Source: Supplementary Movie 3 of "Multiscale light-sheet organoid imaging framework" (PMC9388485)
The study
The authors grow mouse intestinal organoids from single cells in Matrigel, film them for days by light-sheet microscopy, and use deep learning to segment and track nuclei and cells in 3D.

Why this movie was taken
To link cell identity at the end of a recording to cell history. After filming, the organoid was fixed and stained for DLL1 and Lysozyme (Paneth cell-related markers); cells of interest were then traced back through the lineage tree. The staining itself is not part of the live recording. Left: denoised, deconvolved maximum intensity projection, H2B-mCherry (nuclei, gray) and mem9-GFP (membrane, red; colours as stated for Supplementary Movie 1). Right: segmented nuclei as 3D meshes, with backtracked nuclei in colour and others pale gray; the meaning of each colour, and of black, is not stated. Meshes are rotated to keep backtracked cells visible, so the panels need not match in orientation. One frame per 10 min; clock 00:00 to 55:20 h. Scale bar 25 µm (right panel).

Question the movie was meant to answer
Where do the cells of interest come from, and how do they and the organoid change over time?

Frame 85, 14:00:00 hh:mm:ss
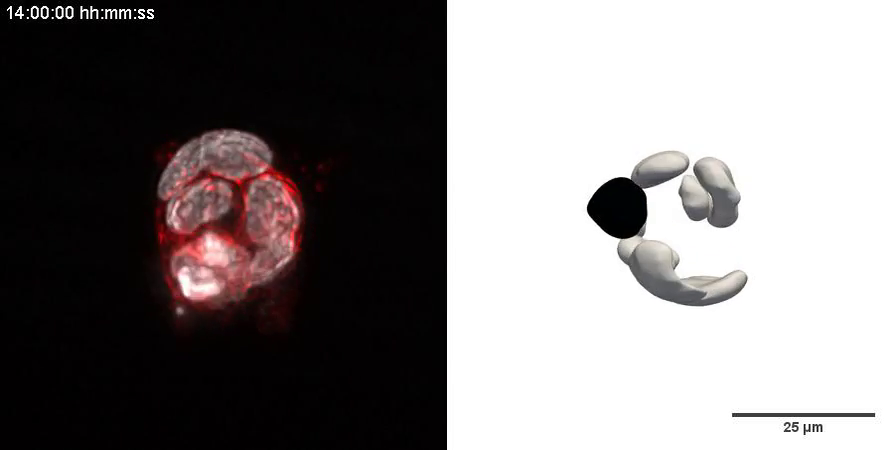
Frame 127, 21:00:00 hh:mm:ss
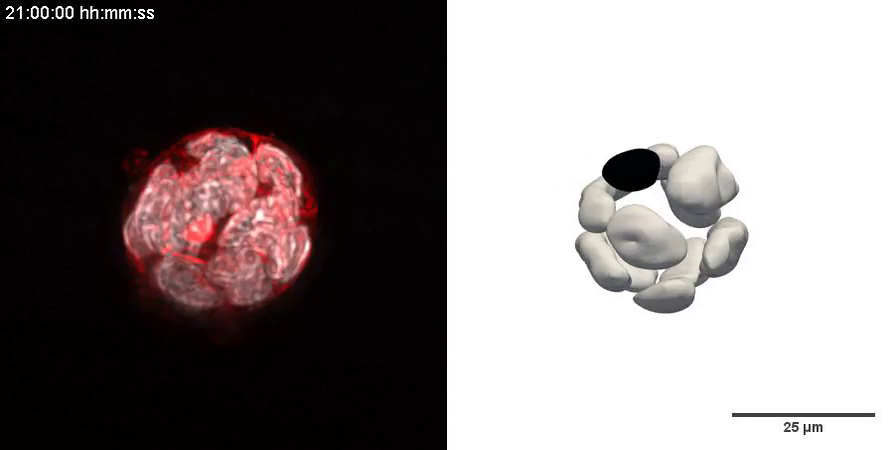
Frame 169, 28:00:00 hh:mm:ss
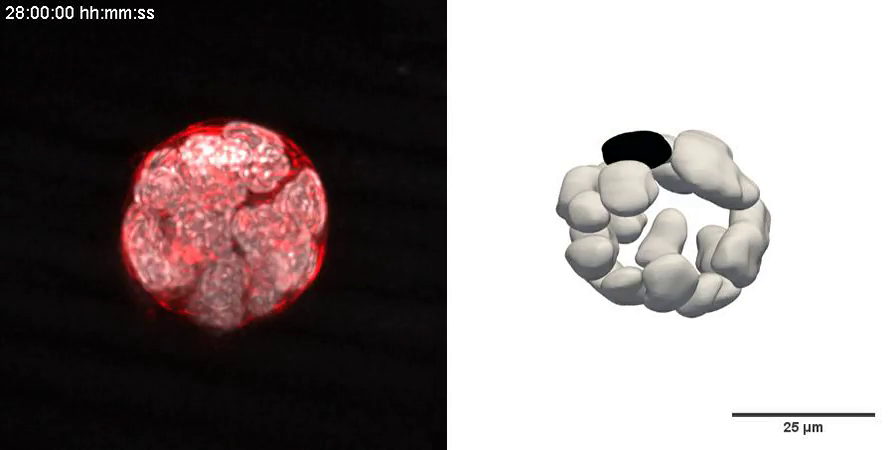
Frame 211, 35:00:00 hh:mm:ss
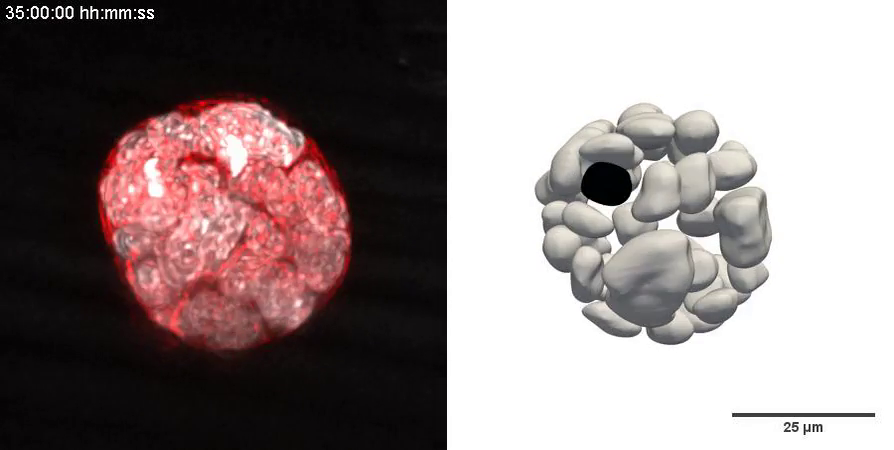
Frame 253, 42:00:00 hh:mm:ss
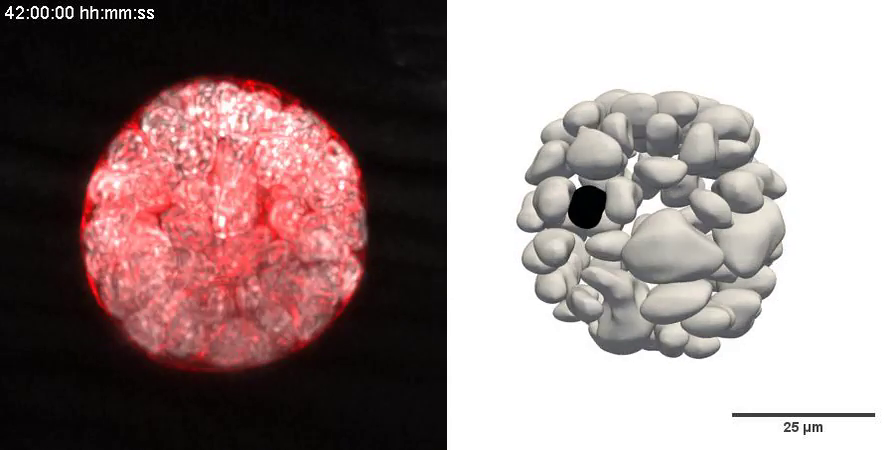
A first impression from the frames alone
One giant-cell lineage may repeat bipolar mitosis about every 10.5 h, with its two giant daughters dividing nearly together. The frames show oversized mitotic figures at about 19:30, 30:00 and 40:20-41:00, which are almost equally spaced. The 30:00 figure sends out two large chromosome sets, and about 10.5 h later two giants divide within about 40 minutes of each other. The simplest inference is one heritable polyploid lineage in which two sisters kept their timing. Its interval would be longer than the 7-8 h seen in the traced black line after 25 h. In general knowledge, extra centrosomes often make polyploid divisions multipolar, so repeated division into two large sets would suggest centrosome clustering or loss. The kinship is inferred, because giants were not tracked here.

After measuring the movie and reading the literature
Giant dividing cells already explained by failed divisions
The giant dividing nuclei in this one organoid appear to belong to one cell family whose early divisions did not finish separating, so that sister nuclei pooled their chromosomes at the next division, and the source paper's own lineage tree already draws this.

Three things the claim needs could not be tested: DNA content, because the projection is saturated; the failed separation itself, because membranes overlap; and spindle poles, which are not labelled. What can be said is that the giant mitoses are real, that they fit one family, and that the paper already draws that family with merging divisions.

In this one organoid there are four oversized mitoses: at 19:20-19:40, at 29:40-30:10, and two at 40:20-40:50. Their bright chromatin covers 66-107 square micrometres for the first two and 88-95 for the central giant of the last pair, against 38-58 for clear ordinary figures. Two figures near 25 h, probably overlapping, reach 57-65. In 3 of the 4 giants, two chromosome sets move apart; the edge giant is face-on. Both sets of 30:20 can be followed by eye to the pair that divides near 40:30.

So the timing holds and the kinship is well supported. Full division each time is not. The 19:50 mitosis made two giant sets, so two completed daughters should give two giant mitoses around 30 h. There is one.

The source paper gives the reason. It says that in this backtracking example one cell undergoes multiple rounds of failed divisions, its daughters merging before a new division, though it cites the tree of another recording there. In the tree of this recording, Fig. 4c and 4g, one narrow family splits near 8 h, rejoins and splits near 19.5 h, and has only two branches after about 30.3 h. These are the times in the movie. The second rejoining is poorly resolved and rests on the branch count. One measurement does not help: chromatin area does not rise between 19:30 and 30:00, as a second doubling might predict. I therefore hold one failure at about 95% and two at about 88%. The summary image of all trees, Supplementary Fig. 7, could not be opened.

The kind repeats in 1 of 3 movies: Movie 2 draws a two-into-two division near 50.6 h. Fig. 5d plots two failures in a row in another recording.

Two-pole division is no surprise in normal mouse cells: only 12% of p53-normal tetraploid mouse fibroblasts were multipolar, although some cultured lines are mostly multipolar.

What remains is small. This one line keeps intervals near 10.5 h while one neighbouring ordinary family shortens to about 7 h. I found no discussion of that in the passages read. With one lineage, interest is low.

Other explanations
1. First reader's version: one polyploid line that divides fully each time. Kinship fits, but two completed daughters of 19:50 should give two giant mitoses near 30 h; one is seen and the tree has two branches, not four. About 7%, allowing that a sister could be hidden or skip division; the flat chromatin area is compatible with this version.
2. Unrelated giants evenly spaced by chance: the 30:20 sets can be followed to 40:20 and the tree times match one family. About 2%.
3. Overlapping ordinary mitoses: the 30:00 figure is one plate giving two large sets, and giant meshes persist between divisions. About 1%.
4. Growth of DNA without failed division (endoreplication): the tree draws two nuclei rejoining. About 2%.

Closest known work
Nearest: PMC9388485 (opened), the source itself: same organoid, same family, same times. Left over as undiscussed in the passages read: the unshortened interval and the two-pole form after a second merge.
PMC3208627 (passages opened): p53-normal tetraploid mouse fibroblasts are mostly bipolar (12% multipolar) and cluster centrosomes; fibroblasts, drug-induced, centrosomes stained.
PMC7250578 (passages opened): newly tetraploid cultured cells, including p53-null RPE-1, are bipolar in only about 20-30%; drug-induced.
PMC9708068 (abstract only): sister cells in mouse intestinal organoids behave alike in proliferation; ordinary cells.
PMC11090133 (abstract only): human hepatocyte organoids become binucleated by late failure of cytokinesis.

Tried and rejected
Bright-chromatin area as a DNA proxy: separates giants from clear ordinary figures, but shows no step between 19:30 and 30:00 and is limited by saturation, angle and neighbours. Tripolar reading of frame 120: rejected, the third body is a separate ordinary plate. Bright lumen material from about 48 h, close to the giants: origin not traced. Automated tracking of the giants and membrane tracing of the failed divisions: not done.

